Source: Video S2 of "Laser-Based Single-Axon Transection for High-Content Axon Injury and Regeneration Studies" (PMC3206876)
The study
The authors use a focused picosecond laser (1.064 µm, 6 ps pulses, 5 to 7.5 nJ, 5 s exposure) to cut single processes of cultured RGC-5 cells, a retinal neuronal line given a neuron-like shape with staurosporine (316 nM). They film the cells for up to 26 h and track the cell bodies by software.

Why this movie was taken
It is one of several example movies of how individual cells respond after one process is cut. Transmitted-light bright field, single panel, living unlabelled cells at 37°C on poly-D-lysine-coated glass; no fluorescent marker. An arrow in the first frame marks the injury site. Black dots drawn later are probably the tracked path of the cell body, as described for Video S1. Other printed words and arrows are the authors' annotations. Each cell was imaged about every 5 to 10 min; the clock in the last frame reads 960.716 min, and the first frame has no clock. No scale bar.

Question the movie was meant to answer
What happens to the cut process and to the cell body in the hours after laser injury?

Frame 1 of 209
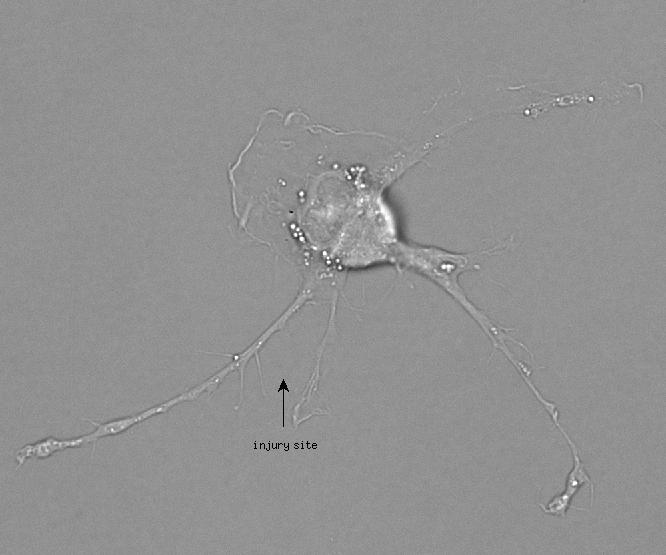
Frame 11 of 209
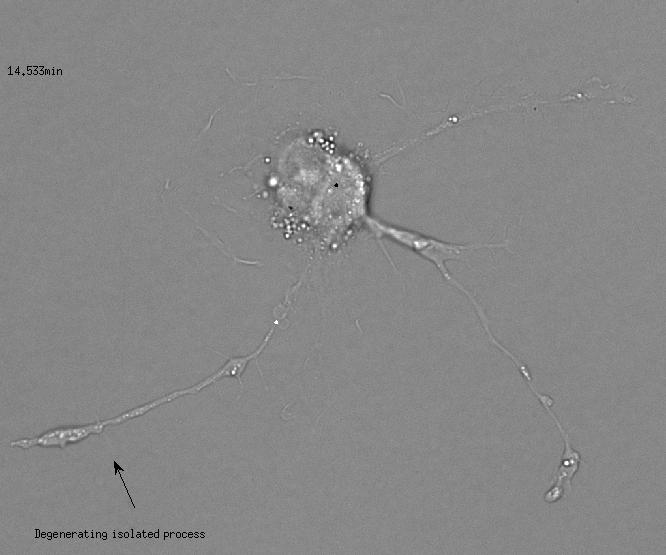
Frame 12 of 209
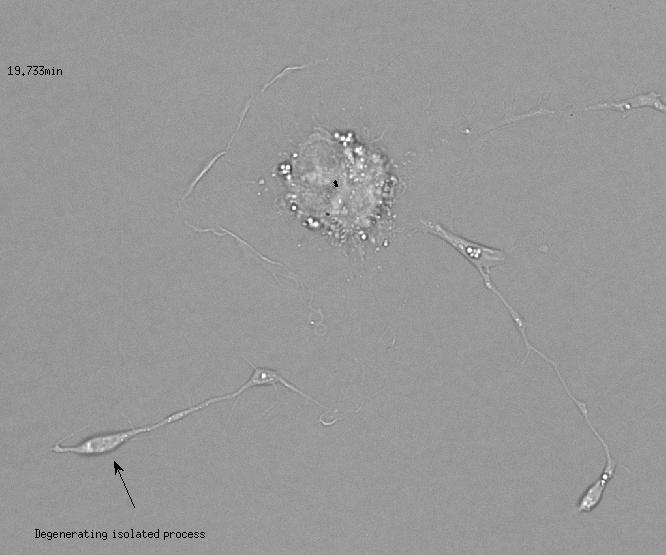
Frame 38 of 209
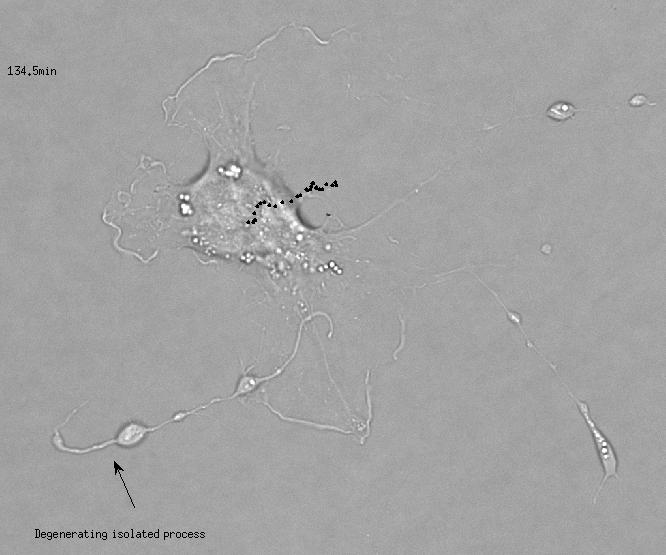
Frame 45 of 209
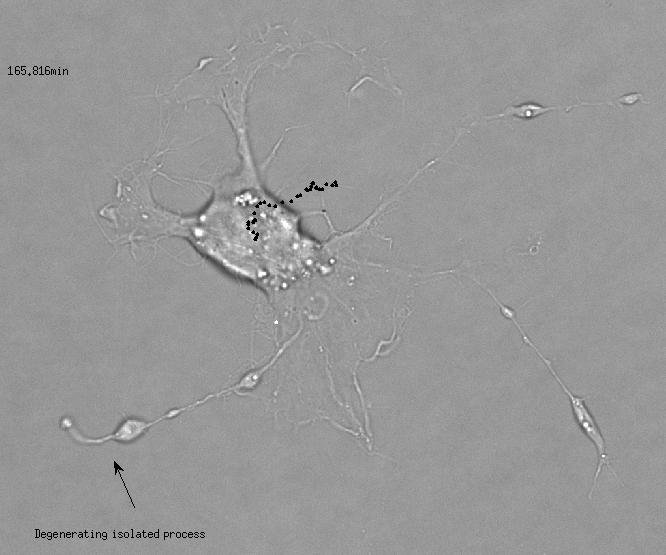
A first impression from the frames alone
The two unlasered processes pass through the same beading and rounding as the lasered segment. By 46 to 72 min the thick unlasered process has a swelling near its soma end, a very thin strand and a rounded tip body, closely matching the lasered segment's inner and outer swellings. The thin unlasered process also gathers lemon-shaped swellings. The look labelled as degenerating is therefore not specific to the cut process. It may be a whole-cell, reversible collapse of neurite shafts, for example a calcium or tension shock, with fate decided later. This is a within-cell comparison that the background does not mention.

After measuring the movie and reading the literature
Beads also appear on neurites left uncut
In one filmed cell, one of two uncut branches thinned and its end rounded up alongside the laser-cut branch, but another of the five films shows the same beads-on-a-thread shape before any laser hit, so the shape alone does not show degeneration, and what caused it here is untested.

Untested first: no uncut or sham-lasered cell is supplied and nothing reports calcium, so no cause can be shown.

After a laser cut, the severed process swells into beads joined by a thread, labelled 'degenerating'. The first reader said both uncut branches did the same and proposed a whole-cell reversible collapse.

Seen: this holds for 1 of 2 uncut long branches, in one cell. The thick right branch already had a tip body before the laser. It rounded from aspect ratio 2.8 to 1.7 by 24 min and 1.4 by 46 min, while its shaft thinned from 13 to 4-5 px; the cut segment's outer body rounded from 3.1 to 1.2 over the same time. The uncut tip stretched at 134 min (3.4) but was back to 1.6 at 235 min, so recovery was not lasting. Single-frame values at frames 26-28 also break the trend, probably through focus. The right inner swelling disappeared by about 100-112 min, unlike the cut segment's. The thin upper branch carried lemon bodies but was uneven before the laser and grew no more so (CV 0.99, then 0.70).

Is the look specific to the cut? Not in Video S1, the one of five films with lemon bodies on a thread before injury (CV 1.36 before, 1.12 after); the same cell is Fig. 2A. One example shows that the shape can occur uncut, not that it is common.

Is it a whole-cell shock? The evidence is divided. For: uncut shafts also thinned in S4 and S5, so in all three assessable cells. In S5 the uncut shaft's unevenness at frame 7 equals the cut one's (CV 1.18 and 1.20). Against: by frame 9 the two differ (0.79 and 1.32), only the cut one breaks into balls, and S4's uncut branches form no lemon beads by eye. Rounding in step is thus repeated in 0 of 2 assessable other cells; S1 and S3 offer no comparison.

My account (about 52%): a shape these processes can take without a cut, sharpened here as the soma flattened at 15-25 min. That driver is inferred. A spreading injury signal (27%) and lost tension (13%) remain open.

The paper's text never compares cut with uncut branches; Figs 3-7 and S1 were not opened. The nearest result, beaded dendrites 12 h after axotomy, is in print (PMC3489851). What is left is a minutes-scale, within-cell timing in one cell of a cell line.

Practical value: a caution that beading alone should not be scored as degeneration in these films. Deciding tests: the control cells, and the same laser dose aimed beside a process.

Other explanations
1) Injury signal (calcium, depolarisation, leak) spreading through the cell: about 0.27. For: 1 of 2 uncut processes rounds by 24-46 min with the cut one; uncut shafts thin in S4 and S5 too. In S5 the uncut CV rises from 0.48 to 1.18 at frame 7, as high as the cut one (1.20), with 32% versus 37% undetected. Against: by eye the S5 uncut shaft stays one line without balls while the cut one balls up; by frame 9 it reads CV 0.79, 9% undetected, versus 1.32 and 41%, though at frame 12 it is again 0.96 and 22%. S4 shows no lemon beading of uncut branches to 150 min, by eye only. Calcium untested.
2) Loss of tension after release from the soma: about 0.13. For: the broad right base appears to separate by frame 12. Against: much of the apparent shift is shared by other landmarks; a faint strand may persist (frame 26). Untested.
3) Focus artefact alone: about 0.08. Explains vanishing strands and part of the widths; not tip rounding, stable over frames 13-24.
4) Spontaneous shape change unrelated to injury: cannot be separated from the preferred account without a control movie and is included in its 0.52.

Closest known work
Nearest: PMC3489851 (opened, passages): after axotomy of rat dLGN projection neurons, dendrites (uncut processes of the injured cell) show varicosities at 12 h; it notes that many injury-related dendritic changes reverse after brief injury. Same: uncut processes of an axotomised neuron become beaded. Left as new here: only the timing within one living cell (tens of minutes, side by side with the cut segment, partial and not lasting re-elongation), n = 1, in a non-neuronal line. 
PMC9494812 (opened, passages): axonal swellings can form fast, reversibly and without calcium, with calcium needed to persist. Differs: the stressed axons themselves. 
PMC2629561 (opened, passages): most PC12 neurites normally end in a varicosity. Differs: no injury. 
PMC7508847 (opened, passages): spheroids precede Wallerian fragmentation of cut axons. 
PMC6769104 (opened, passages): axotomy signals cause dendritic spine loss; no early shaft beading in passages read. 
PMC4684327 (opened, passages): staurosporine morphology of RGC-5/661W; no mention of beads in passages read; reports RGC-5 to be of mouse origin.

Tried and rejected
Whole-field focus score does not resolve local focus changes: not used. Flashing dot as drift control: rejected, probably the authors' mark. Registration frame 11 to 12: correlations 0.26-0.69, so no corrected recoil distance is claimed. Width ratio: rejected where median width is 0-3 px. Frames 13, 15 and 33 of the top process: shaft too faint to trace. Strand gaps read as breaks: rejected, they close at frame 26. Bead spacing: not measured, too few beads. S4 uncut branches and S3: judged by eye only, widths not measured. The S5 contrast is weaker than first stated: on the width metric cut and uncut do not differ at frame 7.

